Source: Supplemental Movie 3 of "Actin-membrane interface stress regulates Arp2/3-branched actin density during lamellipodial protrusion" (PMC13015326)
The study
The authors image mouse fibroblasts whose own Arp2/3 complex, which nucleates actin branches, is fluorescently labelled, and ask how the substrate, signalling and mechanical conditions affect branched actin in cell protrusions.

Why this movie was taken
It looks at WAVE1, a nucleation promoting factor that activates Arp2/3, in a fibroblast on glass coated with poly-L-lysine, which holds cells by electrostatic attraction rather than by engaging integrins. A companion movie shows a cell on fibronectin. The cells cannot make their own fibronectin (Fn1 disrupted). They stably express mEmerald-WAVE1, and the Arpc2 subunit of Arp2/3 is tagged with mScarlet at its own gene. Left panel: WAVE1 alone, in grey. Right panel: the same cell with both markers merged; from the match with the left panel, green appears to be WAVE1 and magenta Arpc2 (colours not stated). Live confocal imaging. The printed clock runs from 00:00 to 04:05, apparently min:s, so about 5 s per frame. Scale bar 10 µm.

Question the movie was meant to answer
Where is WAVE1 in a cell on poly-L-lysine, and how do its location and behaviour over time compare with those of Arp2/3?

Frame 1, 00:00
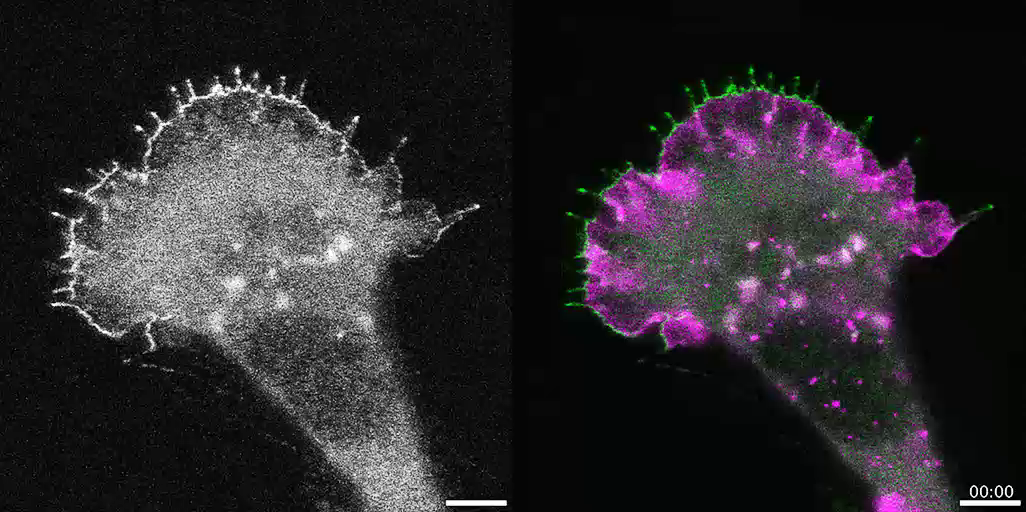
This fibroblast has a broad, lobed lamellipodium at its front and a narrower body trailing behind. In such protrusions, Rac signalling normally activates the WAVE complex at the plasma membrane. WAVE then switches on Arp2/3, which nucleates new filaments as branches on existing ones. Arp2/3 is built into the network and carried rearward with it until the branches come apart, whereas WAVE largely stays with the membrane. The experiment asks whether this arrangement holds when the cell is held by charge on poly-L-lysine and cannot make its own fibronectin, so that integrin engagement should be low.

The machinery is already separated by position. WAVE1 forms a thin, nearly continuous line along the outer edge, while Arpc2 fills a band several micrometres deep behind it, as expected if branches form at the membrane and persist inward. Arpc2 is uneven, with dense patches and radial streaks that are probably thicker or folded network, such as ruffles. WAVE1 also marks many thin spikes beyond the edge, often brightest at their tips, with little Arpc2; these are probably filopodia or retraction fibres. Diffuse WAVE1 in the cell body looks like a cytosolic pool. Spots nearer the cell centre carry both signals or Arpc2 alone and may be endosomes, though autofluorescence could contribute to the shared ones. One frame cannot show whether the edge is advancing.

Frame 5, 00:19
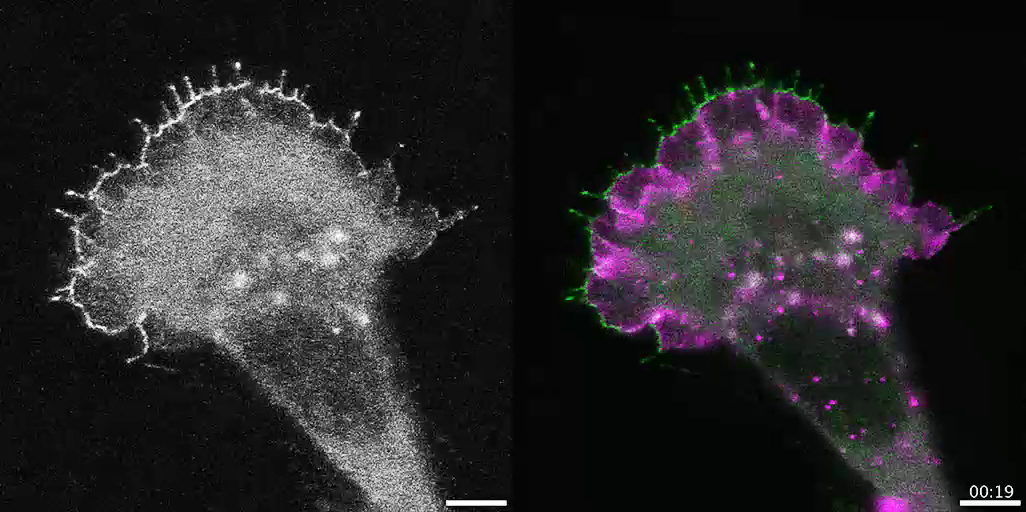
The branched network is rearranging faster than the membrane line of WAVE1 that is thought to seed it. Over 19 s WAVE1 keeps tracing the front, which barely moves except on the left flank, where it draws back by about 1 µm, and WAVE1 stays with the membrane as it does so. Behind it, Arpc2-rich patches on that flank shift inward and regroup into ridges bordering scalloped pockets with less Arpc2. Rearward flow of branched network, or ruffles folding back, would both do this, and the edge retraction accounts for some of the shift.

With the front nearly stationary, new assembly is probably balanced by rearward flow, as expected if weak integrin engagement gives the network little grip; this movie does not measure adhesion. The small side lobe loses its rounded outline and narrows, so some protrusions are already collapsing. Most WAVE1 spikes persist, though a few on the left flank shorten.

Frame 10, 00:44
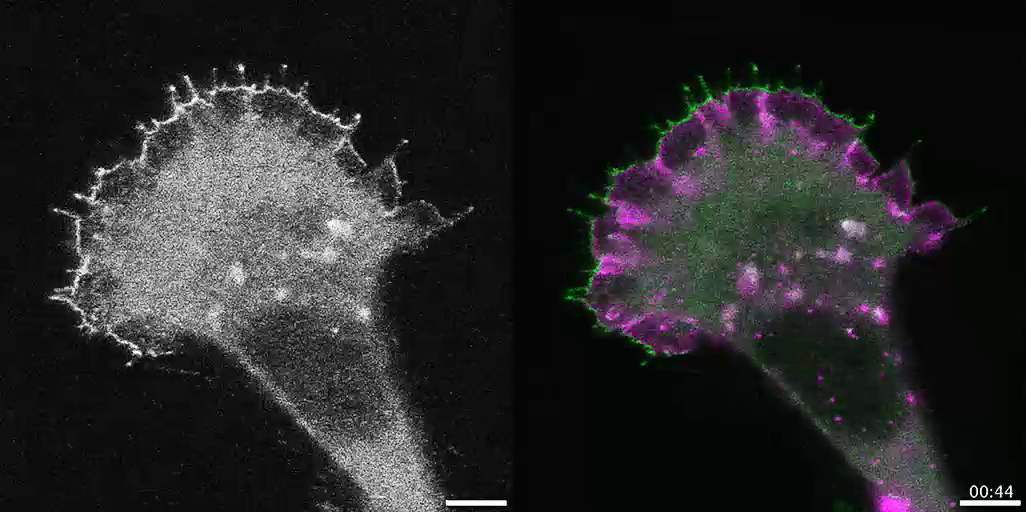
The edge is filling in its own indentations, and WAVE1 keeps to the membrane as it does so. On the lower left flank, the deep notch between two lobes persists until about 00:29, then closes within roughly 10 s. WAVE1 then follows the smoother new margin, while Arpc2-rich folds remain inside along the former boundary and weaken by 00:44. A shallower indentation on the right shoulder also fills outward by about 1–2 µm. As it does, the Arpc2-rich ridge behind it withdraws and fades, and neighbouring Arpc2-poor pockets merge into one.

Ridges therefore seem to be anchored at inward kinks in the edge, where network from adjacent lobes probably converges or buckles; when a kink fills, its ridge moves rearward and disassembles. Ruffles settling down could look similar. The front crest is nearly stationary, so advance is local. WAVE1 sharpens along the small flap on the right flank, and the adjacent side lobe persists, so its earlier narrowing was not the start of a steady collapse.

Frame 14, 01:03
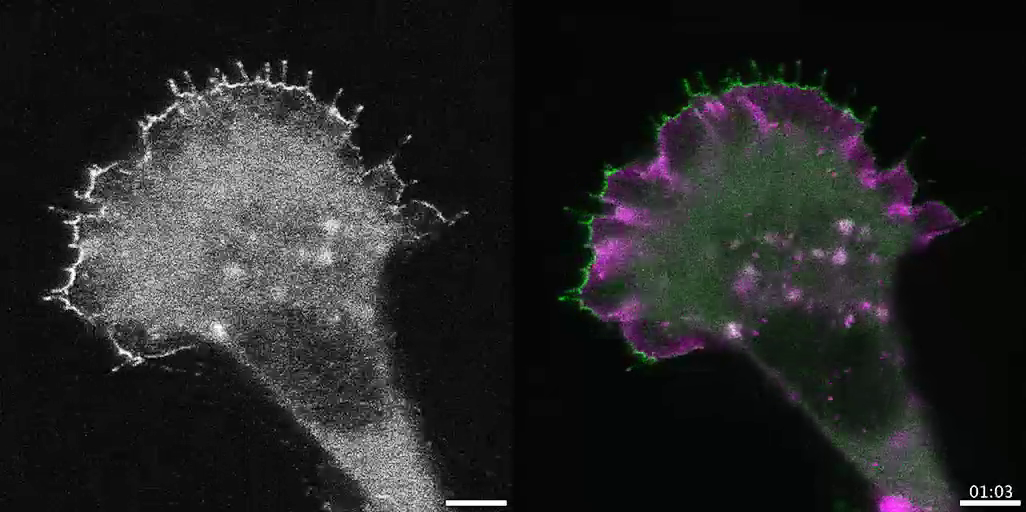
Most of the front is now edging outward together, and it does so by turning some kinks into smooth margin while making others, which supports the idea that Arpc2-rich ridges belong to infolded edge. The outward phase peaks at about 00:58 and has begun to ease by 01:03. At the crest, WAVE1 briefly extends inward for several micrometres along the central ridge, clearest at 00:49. By 00:53 that streak is gone. The WAVE1 line runs smoothly across and, by the end, sits up to about 1 µm farther forward, while the Arpc2 ridge slants, separates from the edge and weakens. A fold of WAVE1-bearing membrane probably flattened, leaving its branched network to move rearward and come apart; a ruffle settling into the focal plane could look similar.

Along the left flank, kinks deepen between lobes by 01:03, WAVE1 follows their contours, and Arpc2 concentrates behind them. Convergence of network from neighbouring lobes or local membrane retraction could do this. The crest was nearly stationary earlier but has now advanced modestly, so assembly there can outpace rearward flow despite presumably weak integrin grip. WAVE1 spikes persist along the crest in similar numbers.

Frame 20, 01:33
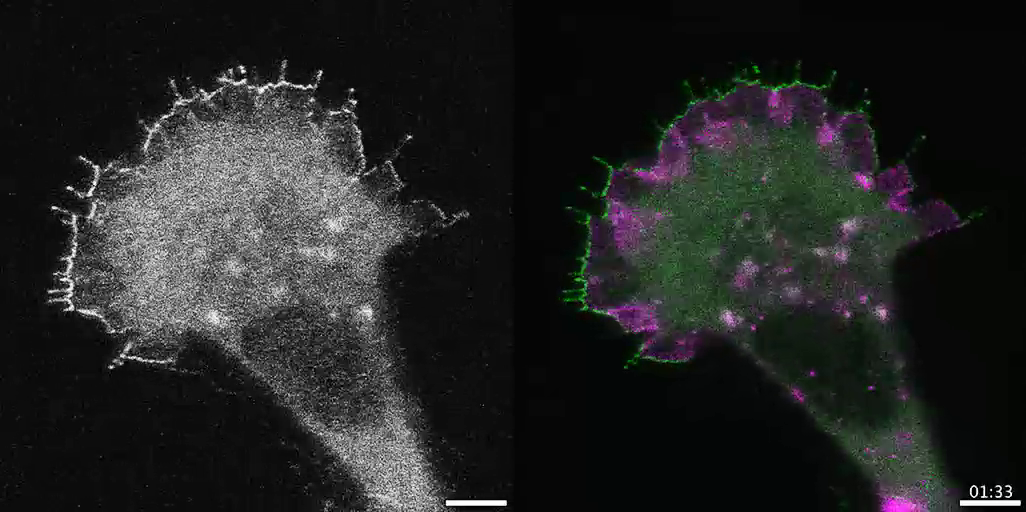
Much of the front now draws back by 0.5–1 µm, reaching its innermost position at about 01:28, while the right shoulder alone extends by up to about 2.5 µm. Arpc2 breaks up into separate patches behind a WAVE1 line that stays largely continuous. On the left flank, the kinks that were deepening partly straighten. WAVE1 runs more evenly there by 01:33, and the Arpc2 ridges that abutted it become broader and more diffuse, leaving dimmer network next to the membrane. The lower-left corner withdraws, so a notch reopens beside the lowest lobe. On the right shoulder, WAVE1 joins into one convex line from about 01:23, enclosing a lobe with dim Arpc2 inside and dense patches at its two ends. That fits ridges being tied to the boundaries between lobes.

At the crest, short WAVE1 streaks reach inward by 01:28–01:33 and a dense Arpc2 patch appears just behind the edge, so new folds or small ruffles are probably forming. WAVE1 brightness therefore does not predict Arpc2 density: accumulated network probably reflects local convergence or folding as well as nucleation. The modest advance of the previous half minute was thus partly undone, so protrusion here is intermittent.

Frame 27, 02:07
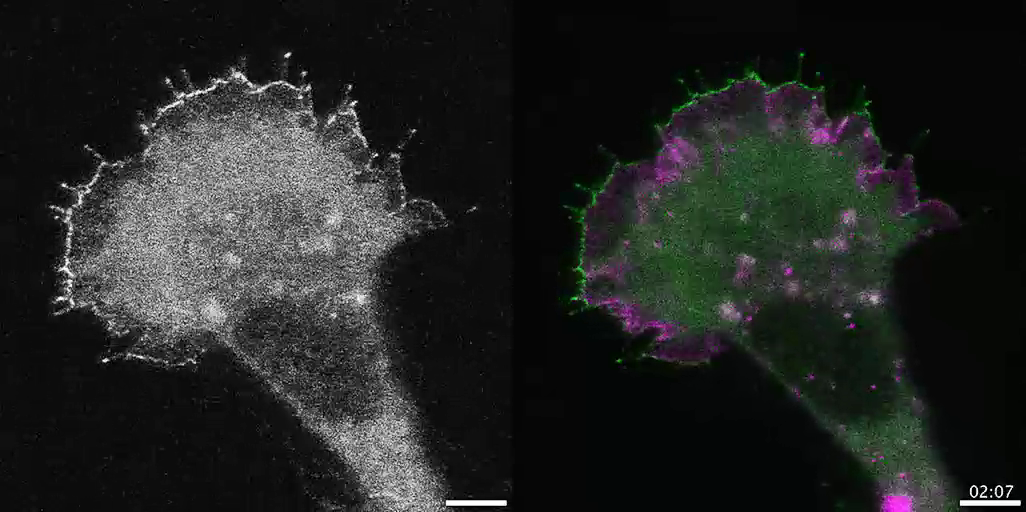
The front is sorting into broader smooth arcs separated by fewer, deeper folds. Along the left flank and left crest, WAVE1 ends as two long, even lines, the flank having moved out by about 1 µm. The Arpc2 patches behind them thin to a dim band, and dense network is left mainly near the indentation between the arcs and at the lower-left corner. Several radial Arpc2 ridges present near the crest around 01:42–01:47 are largely gone by 02:07, so those folds lasted tens of seconds, probably cleared by rearward movement and debranching.

Between crest and right shoulder a cleft opens instead. The WAVE1 line has parted there by about 01:38, and the cleft is distinct by 01:52 and 4–5 µm deep by 01:57. WAVE1 lines its sides, and Arpc2 grows denser at its base, where a patch already sat at 01:33. Accumulated network can therefore precede a visible cleft, perhaps because local convergence or contraction pulls the membrane in, although a ruffle unfolding could also expose one. The lowest left lobe lengthens its WAVE1-lined edge toward the cell body, and the notch separating it from the corner narrows and deepens into a slit.

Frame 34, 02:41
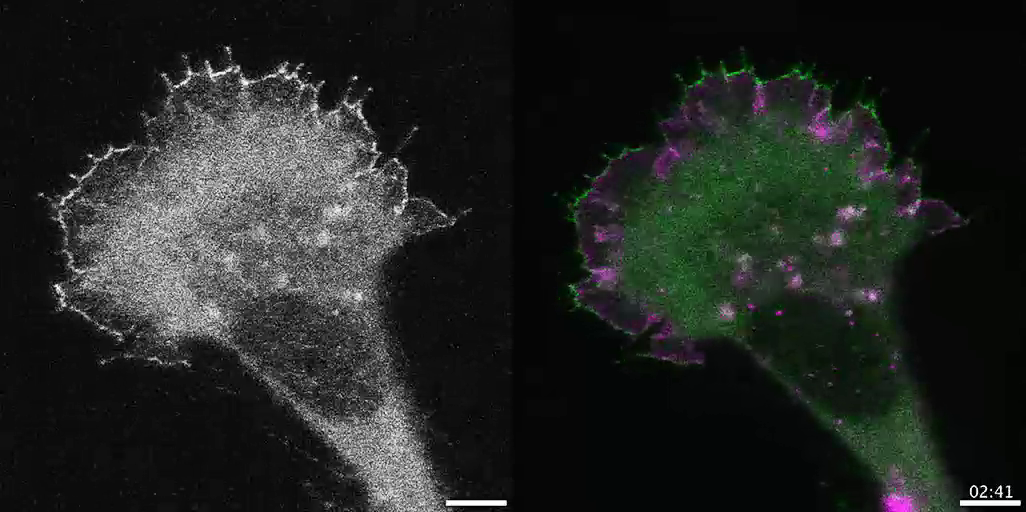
Nearly the whole front is now pushing out together, mostly between 02:27 and 02:41, and fresh folds form where lobes meet. Ground gained far exceeds ground lost. The left crest advances furthest, by up to about 3 µm, with WAVE1 at its leading membrane and only dim Arpc2 behind it, so rapid protrusion here does not require the densest Arpc2. Such a shared surge could come from a front-wide change in Rac signalling, membrane tension or contractility, none of which is reported here. On the side of the left crest facing the left lobe, WAVE1 fades by 02:36–02:41 while an Arpc2 patch remains, consistent with network outlasting its membrane activator, though membrane tilting out of focus could dim the line.

Mid-crest, an older Arpc2 patch has faded by about 02:12. A WAVE1 kink close by is clear at 02:17 and already has a small Arpc2 spot at it; as the kink becomes an inward streak by 02:27–02:31, the spot grows into a dense ridge. Here folding and network accumulation proceed together, unlike at the right-hand cleft, where network came first. That cleft becomes shallower but keeps Arpc2 at its base. The ragged, Arpc2-rich lower-left corner fills into a smooth lobe with dimmer Arpc2, while patches gather at the indentation above it, so the long, even arcs were temporary.

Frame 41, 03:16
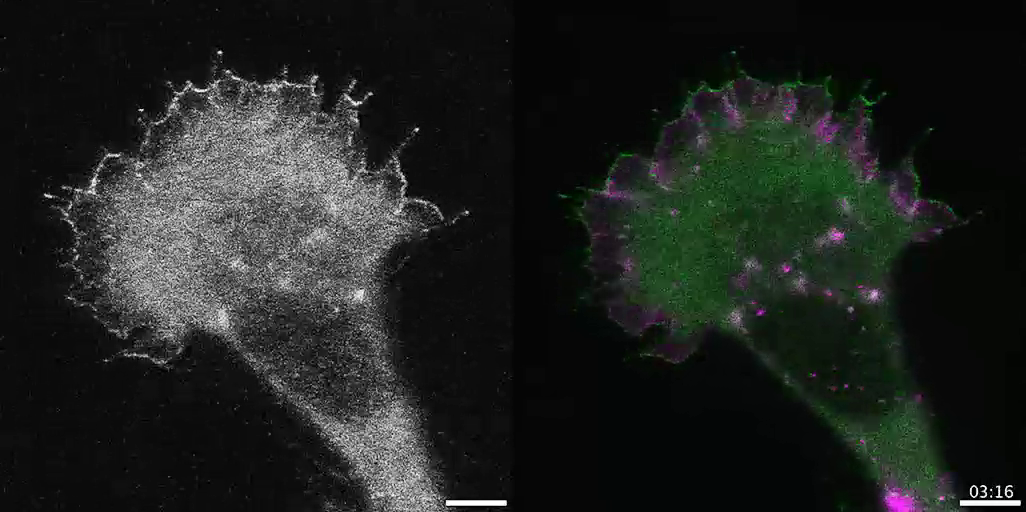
The front has switched from protrusion to retraction almost everywhere, undoing most of the preceding advance. The left flank becomes jagged from about 02:46 and by 03:16 has withdrawn 1.5–2 µm, slightly more at the lower-left corner; the crest draws back by about 1 µm, more in places, and the lower right shoulder by up to 2 µm. WAVE1 still marks this retreating membrane, but along the left flank its line is patchiest at 02:46–03:06, and the dense Arpc2 patches there give way to a weaker band. Reduced local activation of WAVE and Arp2/3 could explain both, though a crumpled or tilted membrane would also dim the line. That so many lobes turn within half a minute suggests a shared cause, such as contraction or membrane tension, which this movie does not report.

The exception is the side of the left crest facing the left lobe: WAVE1, which had faded there, regains a sharp line by about 03:01–03:06 as the membrane bulges slightly outward, and it also runs several micrometres into the cleft between them. WAVE1 therefore returns to an edge within tens of seconds. The mid-crest infolding flattens. A second WAVE1 streak, which formed on the left part of the crest by about 02:51, lies detached behind the edge at 03:06 and then largely disappears, while Arpc2 persists beneath it and spreads into several radial streaks. This fits a fold or small ruffle clearing before its branched network does.

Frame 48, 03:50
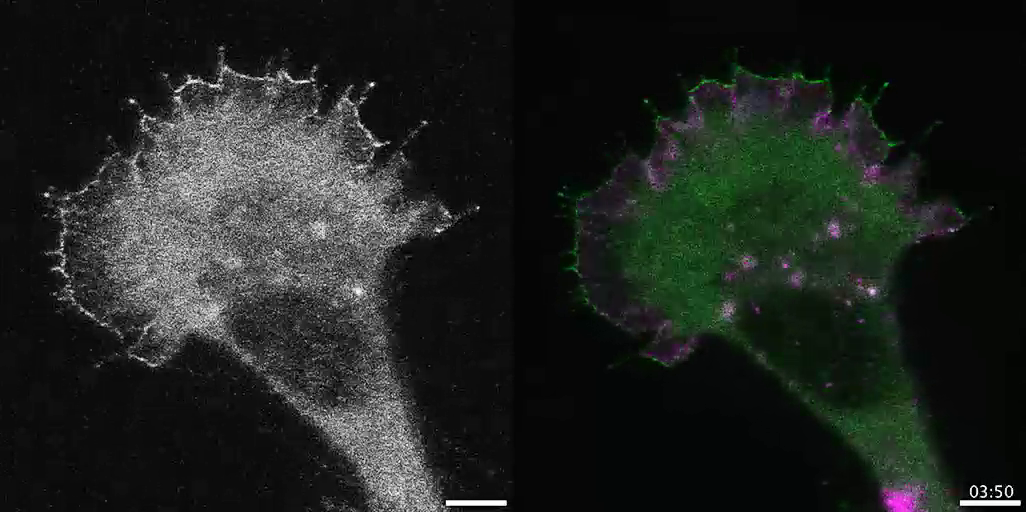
The front has reversed again and re-extends almost everywhere, regaining nearly all the area it had lost, with little further gain after about 03:40. The left flank, still jagged at 03:25, moves out by about 2 µm, and by 03:35–03:40 WAVE1 forms a nearly continuous line there, with only dim Arpc2 behind it. The earlier retreat was therefore a transient pause, probably followed by renewed WAVE recruitment, though a membrane flattening back into focus would also sharpen the line. In other motile cells, Rac1 and RhoA oscillations drive alternating protrusion and retraction at the front (PMC7380942); whether they do so here is a guess.

The right shoulder bulges outward by about 2–2.5 µm beneath an intact WAVE1 line, its interior low in Arpc2 and its base dense. This again shows that a protruding edge can carry WAVE1 at the membrane without the thickest accumulated network. The crest advances by about 1 µm as smooth arcs, and its radial Arpc2 streaks, distinct at 03:25, largely fade by 03:50.

A few places go the other way. The left crest lobe, still bulging at 03:25, draws back into kinks with patchy WAVE1, and Arpc2 becomes denser behind it. On the right flank WAVE1 loses its sharp line and persists mainly at the flap tip, while some Arpc2 remains. Local control of protrusion thus acts on top of the shared reversal.

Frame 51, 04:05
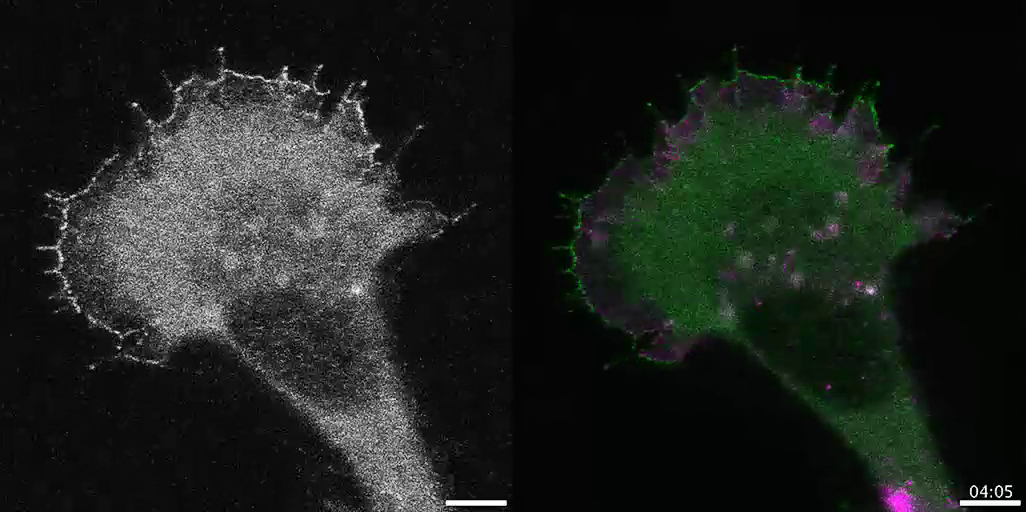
The cell ends the movie in another, milder withdrawal that is uneven along the front. The small lobe beyond the right shoulder draws back most, by 1–2 µm, and the neighbouring flap by just under 1 µm, both with only faint WAVE1 at their edges. The shoulder itself holds its ground, its WAVE1 line breaking into short, jagged segments toward the base, while the Arpc2 patch there weakens but persists. The neighbouring crest keeps a smooth WAVE1 line whose end extends toward the cleft between them. The left crest lobe completes its collapse: the kinked margin becomes a concave, WAVE1-lined edge, with Arpc2 patches left behind it. The left flank keeps its recovered WAVE1 line and stays nearly still, as spikes along it become more prominent.

Over four minutes the front has expanded and drawn back about once a minute, many lobes moving together while individual ones fold or collapse on their own. WAVE1 stays mainly at the membrane through both phases and is on average brighter where the edge advances, while Arpc2 occupies a deeper, patchier band that can outlast local WAVE1 and is on average denser where the edge withdraws. WAVE1 recruitment to the edge therefore persists on poly-L-lysine, so strong integrin engagement is probably not required, although residual adhesion was not measured here.

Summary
WAVE1 concentrates along the plasma membrane, where WAVE is known to activate Arp2/3. Arpc2 marks a deeper band, as expected if branched network forms at the edge, moves rearward and comes apart. This fibroblast keeps a broad lamellipodium whose front expands and draws back about once a minute, with outermost positions near 00:58, 01:47, 02:41 and 03:45. The clearest reversals, retraction at 02:41–03:16 and re-extension at 03:16–03:50, involve nearly the whole front. On top of this, single lobes fold, fill and collapse. Indentations fill by 00:44, while kinks deepen on the left flank by 01:03. Arpc2-rich ridges often sit behind kinks and fade over tens of seconds when the edge smooths. A cleft between crest and right shoulder opens from about 01:38 and keeps dense Arpc2 at its base. The left crest advances up to 3 µm by 02:41, and its flank-facing lobe has collapsed by 04:05. The left flank retracts by 03:16, its WAVE1 line patchiest at 02:46–03:06, and has a nearly continuous line again by 03:40. Net advance over four minutes is only 1–2 µm along most of the front, more at the right shoulder. Arpc2 falls to about a third in lamellipodium and cell body alike, so mScarlet bleaching probably explains most of the dimming; it is not evidence that branched network was lost.

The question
On poly-L-lysine, WAVE1 forms a thin, nearly continuous line at the protruding membrane and marks spikes beyond it, with a diffuse pool in the cell body. It follows the edge outward and inward, is on average roughly a quarter brighter where the edge advances than where it withdraws, and can fade and return within tens of seconds. Arpc2 lies behind it in a wider, patchier band that can outlast local WAVE1 and tends to be denser where the edge withdraws or is concave; allowing for bleaching does not remove this. The movie answers location clearly (00:00, 00:44, 02:07) and dynamics partly (02:36–02:41, 03:16–03:40, 04:05). Flow and turnover were not measured, focus and membrane tilt affect intensities, and this is one cell. In the companion cell on fibronectin, WAVE1 also lines the edge, but Arpc2 falls off within 2–3 µm of it instead of filling a band several micrometres deep. One cell each, imaged at different intervals, cannot show that fibronectin causes this, or that integrins are wholly disengaged here.

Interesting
1. WAVE1 marks spikes, often brightest at their tips, with little Arpc2 (00:00, 04:05). It may bind tip proteins there without activating branching, or remain on retraction fibres. The localisation is clear, its role uncertain. Test: image WAVE1 with actin, VASP or myosin X, and compare an Arp2/3-binding-deficient WAVE1.

2. Dense Arpc2 collects between lobes, while protruding lobes are often Arpc2-poor. Converging flow, or folding that thickens the edge, could concentrate network. I am fairly confident of the pattern, less of the cause. Test: track actin speckles alongside a membrane and volume marker in fast 3D imaging, with and without myosin II inhibition.

3. A strong Arpc2 accumulation persists in the trailing body without matching WAVE1 enrichment (00:00–04:05). Another activator, such as WAVE2, N-WASP or WASH, could act there; aggregates or a neighbouring cell are alternatives. Confidence is low because it lies at the edge of the field and saturates the display, so changes in its strength cannot be read. Test: image the whole rear with actin and those activators, then deplete each.

4. Much of the front reverses together (02:41, 03:16). Membrane tension, contractility or oscillating Rac and Rho could couple the lobes. The shared motion is clear; four swings are too few to call it rhythmic. Test: image edge motion with a tension probe or Rac and RhoA reporters, with and without myosin II inhibition.

